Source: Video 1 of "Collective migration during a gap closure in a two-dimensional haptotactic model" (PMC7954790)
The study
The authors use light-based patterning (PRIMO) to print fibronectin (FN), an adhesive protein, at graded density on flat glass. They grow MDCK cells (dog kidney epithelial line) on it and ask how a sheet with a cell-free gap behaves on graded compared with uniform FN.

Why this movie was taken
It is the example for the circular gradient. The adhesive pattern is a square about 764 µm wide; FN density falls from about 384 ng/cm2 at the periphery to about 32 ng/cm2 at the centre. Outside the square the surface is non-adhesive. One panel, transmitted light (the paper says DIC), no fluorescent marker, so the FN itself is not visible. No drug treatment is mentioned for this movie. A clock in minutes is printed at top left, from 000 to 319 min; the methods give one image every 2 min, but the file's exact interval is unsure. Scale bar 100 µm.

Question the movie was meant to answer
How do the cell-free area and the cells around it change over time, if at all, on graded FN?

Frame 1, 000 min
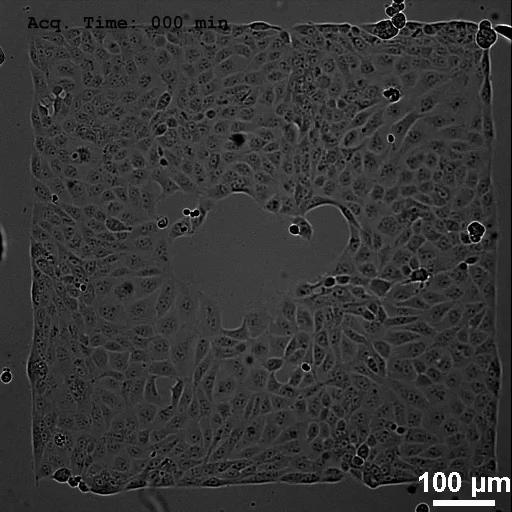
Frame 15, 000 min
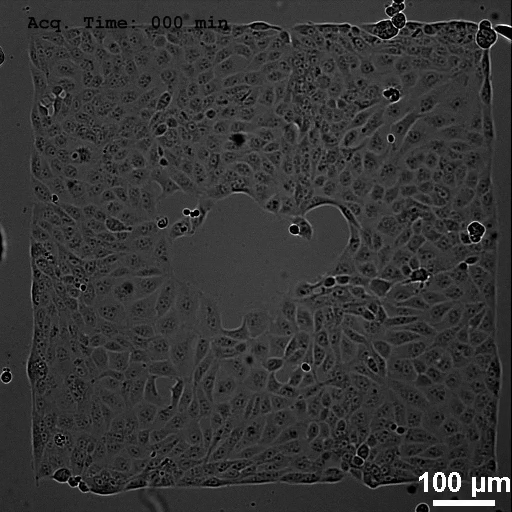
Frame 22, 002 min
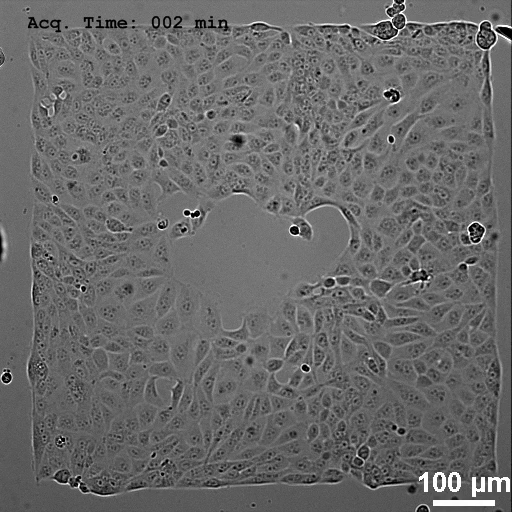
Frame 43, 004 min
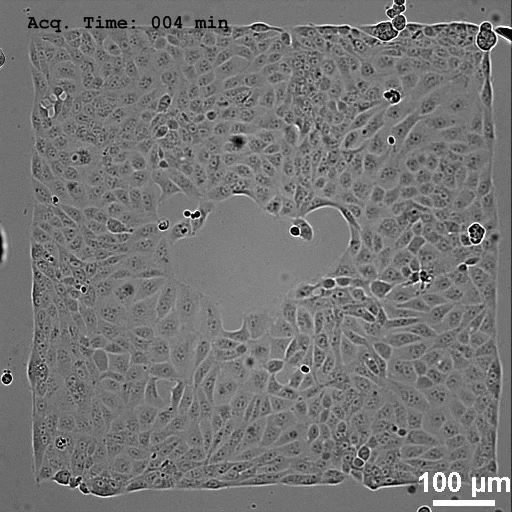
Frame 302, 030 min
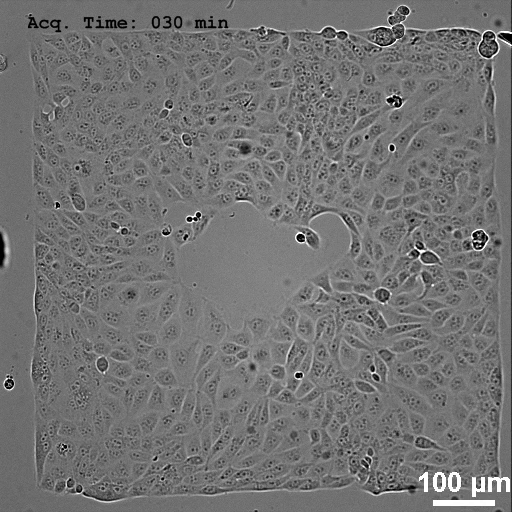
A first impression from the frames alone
A smooth concave arc resists closure for more than 200 min, then collapses late. Seen: the smooth upper arc keeps its curve and moves little from 000 to about 209 min while flat fronts at other margins advance. It then narrows to a tight hook by about 237 min and is gone as a separate arc by 249 min. Established: in other MDCK gaps concave stretches tend to move fastest, by purse string, so a lagging concave edge is unexpected. Inference: the cable may be held by anchored ends, or crowded cells above may not yield, until neighbouring fronts release or bypass it. The initial barrier geometry could also set it. Actin is unlabelled, so a cable is not shown.

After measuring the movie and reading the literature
Upper-left gap edge stalls; the arc does not
In the one movie measured, a short stretch at the upper left of a closing hole hardly moves for about four hours while the curved top edge beside it advances slowly, and the hole disappears there when the facing cells arrive, not because a curved edge suddenly gives way.

Limits first: one gap was measured, actin and FN are invisible, and no test of cause can be run on these files.

The first reader saw a smooth concave arc at the top of the gap hold for over 200 min and then collapse. After removing stage drift, something real remains, but it is different. The top of the arc is not held: it advances about 43 um in 200 min, against 52-66 um at the bottom, 61 um at the left and 115 um at the right (read by eye). What hardly moves is a short shoulder to its left: 7-10 um on 2 of 2 lines. Nor is one arc preserved: the early bright rim is gone by about 86 min and a smooth arc of another outline is seen from about 120-140 min, though focus varies. And nothing collapses: the shoulder stays until an opposing front meets it at about 225-245 min.

Concavity does not predict delay here. Of 3 smooth concave stretches, 2 closed early. Over frames 31-745 concave edge moved faster than convex (18.5 against 5.8 um/h, rho 0.55), and the shoulder began slightly convex. Ravasio and colleagues reported this pattern. But the link is weak: significant in 4 of 7 overlapping intervals. After about 75 min contour speeds no longer separate shoulder from apex, and the shoulder stays slow on kymographs after turning concave, so curvature alone is not enough.

A flow test was added. At 94-204 min, 2 of 32 windows behind the shoulder moved toward the gap and 18 away; behind the apex 30 of 32 moved in. At 0-66 min the shoulder was mixed (12 in, 9 out, of 29). So the apex moves with its tissue, which argues against restraint there, and the shoulder lacks inflow. This is association; stall and missing inflow may be one event. Crowding came out against: a rough blob count gives 6-7 at the shoulder and 11-12 at the apex. A dead-cell cluster or local FN defect is untested. Barrier shape is excluded, since stencils were used only on uniform coatings.

In 1 of 3 other movies, the step gradient, a smooth lower wall and concave corner also lingered to about 180 min; images are sparse, and there the slow corner is concave, which leaves the first reader's idea some room.

The paper's Fig. 1D outlines show the hook at 220 min; Figs 2-4 report no local edge motion. Overall: an ordinary local stall of a known kind, with the cable idea unsupported.

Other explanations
1. Cable held at anchored ends (first reader). For: smooth bright rim early; slow apex; movie 3's slow concave corner. Against: apex advances 43 um, 30 of 32 windows behind it flow in, 2 of 3 concave stretches close early. Actin unlabelled, so not excluded. About 10%.
2. Crowded cells above do not yield. Test now run: dark-blob count, a rough proxy, in 4 early frames. Shoulder 6-7 blobs (6.4-7.4 per 10,000 um2), apex 11-12 (11.1-12.1), other sectors 9.2-12.5. The shoulder looks sparser, not crowded; counts are small and blobs are not verified nuclei. About 3%.
3. Initial barrier geometry. Excluded for this movie: gradient gaps form as cells spread first on high FN; stencils were for uniform coatings.
4. Local FN level or printing defect. By design the shoulder, about 105 um from the pattern centre, is not at the FN minimum (inference). FN is invisible, so a defect is open. About 12%.
5. Drift, focus or reading error. Stall stays after registration and other margins move. About 5%.
Remainder: none of these.

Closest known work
Nearest: PMC4510701 (Ravasio 2015, passages read). MDCK gaps of mixed curvature: tissue-concave edges faster, convex ones slower and 'on halt' until neighbours catch up. Same: initially convex shoulder halts, concave stretches faster early. Different: stencil shapes, replicated. Left as new: on an FN gradient, in 1 gap, the shoulder stays slow after turning concave.
PMC6110746 (Vishwakarma, passages read): follower dynamics decide which margin parts lead. Same: edge advance goes with what happens behind it. Different: stresses measured there, only displacement here.
PMC10482382 (passages read): cables at concave, focal adhesions at convex MDCK edges; no stall in passages read.
PMC4309897 (passages read): purse-string closure over non-adherent gaps in keratinocytes.
PMC12527913 (search abstract only): crawling at convex, purse string at concave edges.
PMC7954790: source.

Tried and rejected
Texture-threshold masks leak into flat lower-left lamellae from about frame 1375, and also in some earlier frames such as 451, 535, 955 and 1081; areas not used. Automatic ray edges jump onto debris, so headline numbers are by-eye readings. Phase-correlation registration disagreed with landmarks and was replaced. The first flow test (one or two windows per ray, some jumps) was replaced by; its claim of outward motion in both periods is withdrawn for 0-66 min. Movie 3 kymographs failed, replaced by panels. Contour speeds after about 75 min do not separate shoulder from apex.

